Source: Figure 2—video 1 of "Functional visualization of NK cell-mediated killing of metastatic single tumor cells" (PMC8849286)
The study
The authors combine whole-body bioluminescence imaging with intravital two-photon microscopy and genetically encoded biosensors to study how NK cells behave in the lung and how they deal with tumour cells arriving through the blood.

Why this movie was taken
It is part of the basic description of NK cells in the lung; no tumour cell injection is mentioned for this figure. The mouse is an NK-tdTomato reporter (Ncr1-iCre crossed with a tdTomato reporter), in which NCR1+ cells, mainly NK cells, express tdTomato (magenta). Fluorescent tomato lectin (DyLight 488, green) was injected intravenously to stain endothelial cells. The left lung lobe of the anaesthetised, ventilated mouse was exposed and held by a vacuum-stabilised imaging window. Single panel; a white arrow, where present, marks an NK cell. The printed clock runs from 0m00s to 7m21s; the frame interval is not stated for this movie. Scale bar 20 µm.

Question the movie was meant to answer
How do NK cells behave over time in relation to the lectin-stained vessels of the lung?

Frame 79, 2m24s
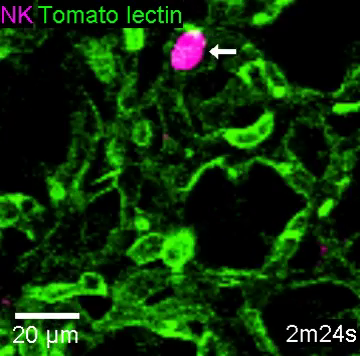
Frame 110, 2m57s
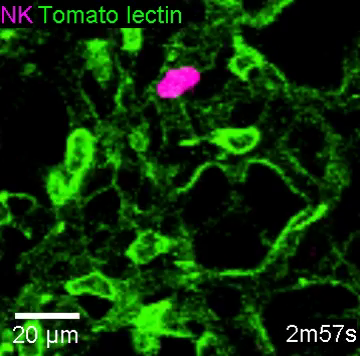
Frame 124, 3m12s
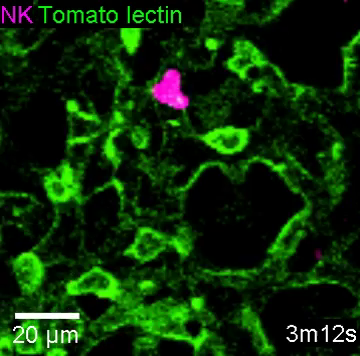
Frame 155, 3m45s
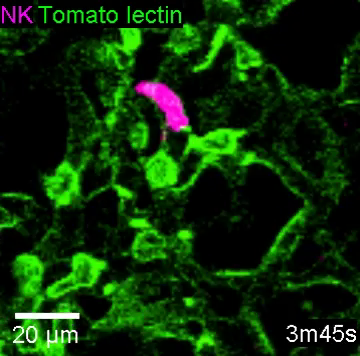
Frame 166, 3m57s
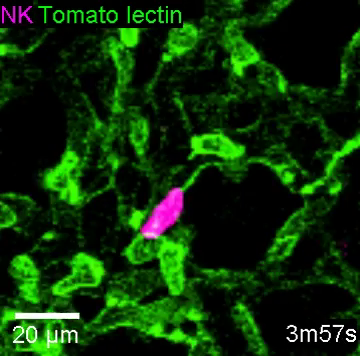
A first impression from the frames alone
One NK cell alternates stalling, slow creeping and sudden slips along the capillary bed. Seen: the cell stops, creeps about 10 µm at crawling speed to 2m57s, reshapes in place to 3m45s, moves about 32 µm between 3m51s and 3m57s, then stays lodged and bent until about 5m24s. Further slips follow at 5m27s, 5m51s and 6m45s-6m54s, and the cell is gone by 7m03s. Alveolar walls drift far less. Known: slips of several µm/s are too fast for lymphocyte crawling, while about 20 µm/min is not. Inference: the cell switches between adhesion-held crawling and flow-driven transport. That would let it sample much endothelium and still cross between segments, a surveillance mode unlike simple transit or steady crawling.

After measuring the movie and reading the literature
Lung NK cell creeps, lodges and slips
One tracked natural killer cell in a mouse lung capillary mostly crept slowly or sat lodged but made a few sudden slips, which is largely the "stall-crawl-jump" patrolling that the paper itself made this movie to show; what drives the slips was not tested.

The cause of the slips could not be tested: this movie has no flow marker and no adhesion blockade, and the one test for separate stall, crawl and jump speeds did not support three states.

What is seen is close to the first description. The arrowed NK cell creeps at about 14 µm/min, slows and lengthens, then moves 31 µm in two 3-s steps beside the large alveolus. It stays bent at its next site for almost 90 s, makes three more slip episodes and is gone at 7m03s. Ten of 102 steps exceed 1 µm/s and carry 54% of the path at every threshold tried; only four exceed 2 µm/s. The whole field moved at most 0.6 µm during slips, but one wall patch read up to 2.4 µm, so the weaker steps are less secure. Steady cell area and intermediate positions make a swap of cells unlikely in the main slip. A second NK cell travels 21 µm in 9 s, although its visible area changes as it does so. That is two of two followed NK cells, in one field.

The opening stop is not as long as the clock suggests. The label jumps a minute at 0m57s, while the pictures and the paper's own 309-s timing show that only seconds passed.

The interpretation is partly supported. Transport by blood is the simplest reading of the fast steps, but a switch in adhesion is inference. Mechanical release competes with it: in three of five slip episodes, over both cells, a lectin-ringed cell ahead cleared or moved before or with the NK cell. That count was made by eye after the fact, one episode was unclear and one showed no clearing, and green change around the cell was no greater at slips than otherwise (p = 0.60). It is a lead only.

The main idea is already in the source paper. This movie was published as the example of "stall-crawl-jump", with the same cell in Figure 2C. There "jump" means leaving for good, and the slips within the visit are drawn as part of the crawl but not named or timed. Population speeds were taken every 30 s, which would average them out. Figure 2 supplement 1 and Figure 4 add no slip data, and the related NK movies are sampled too slowly. What is left as new is a small refinement from one long and one short track, so I score it low.

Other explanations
1. Mechanical wedging and release, including queueing behind other leukocytes. For: the main slip follows a lectin-ringed cell that sits below the NK cell at 3m42s-3m45s and is lower by 3m48s, 3-6 s before the NK cell goes the same way; a ringed cell below the bent NK cell at 5m15s-5m18s is gone by 5m21s, before the 5m27s slip; the ringed cell ahead of NK cell 2 moves on in the same step. That is 3 of 5 slip episodes, by eye and after the fact. Against: 5m51s is unclear and 6m48s shows no such clearing; frame-to-frame green change near cell 1 is not higher at slips (0.212, n=10, v 0.247, n=92; p=0.60). No rate was counted for times without slips. About 45% as a main cause.

2. Different cells swapped between frames. For: a third NK cell appears only at 6m30s. Against: conserved area, intermediate positions, old site empties as the new fills. About 5%.

3. Focus change, ventilation or drift. Against for the large slips: whole-field shift at most 0.62 µm. For some weak steps: right wall patch 1.5-2.4 µm. About 2% for the large slips, 30% as a contributor to weak ones. Focus could also explain the final disappearance.

4. Clock error. Real at 0m57s, but every slip comes later.

5. One broad speed distribution. Log speeds are non-normal (p=0.0004), but BIC barely favours two components (120 v 125), with means 0.21 and 0.38 µm/s that are not creep and slip, and rejects three (131). About 50%.

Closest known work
Nearest: PMC8849286 (opened), the source paper: same cell, same movie, same three-part behaviour. Left as new: only that several slips occur inside what it calls the crawl, in one cell, and the clock error.

PMC8089477 (opened, passages): lung microvascular neutrophils tether, crawl or adhere, with cited capillary transit times of 2 s to 20 min. Same bed, different cell.

PMC12559431 (opened, passages): abstract says LFA-1 and VLA-4 recruit and maintain lung vascular NK cells; the passages found gave no stepwise tracking.

PMC12126238 (opened, passages): neutrophils deform in narrow lung vessels, with PIEZO1. Bears on the squeezing rival; no NK cells.

PMC8485030 (not opened, abstract only): patrolling monocytes as a Lévy-like search.

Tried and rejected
- Two 11.6-11.8 µm/s steps at 6m27s-6m33s in the first track were a mislink to a third NK cell seen in one frame; removed.
- A real one-minute gap at 0m57s: rejected.
- My earlier statement that the wall moved at most 0.31 µm covered the alveolus patch at some slips only; the fuller check gives larger values in other patches.
- Template tracking of lectin-ringed cells: two of three tracks hopped or may have hopped between look-alikes; speeds not used.
- Three-state speed mixture: not supported.
- Excess local green change at slips, as a sign of flow surges or queue clearing: not found, p=0.60.
- Fig 4 movies as replicates: sampling too coarse.

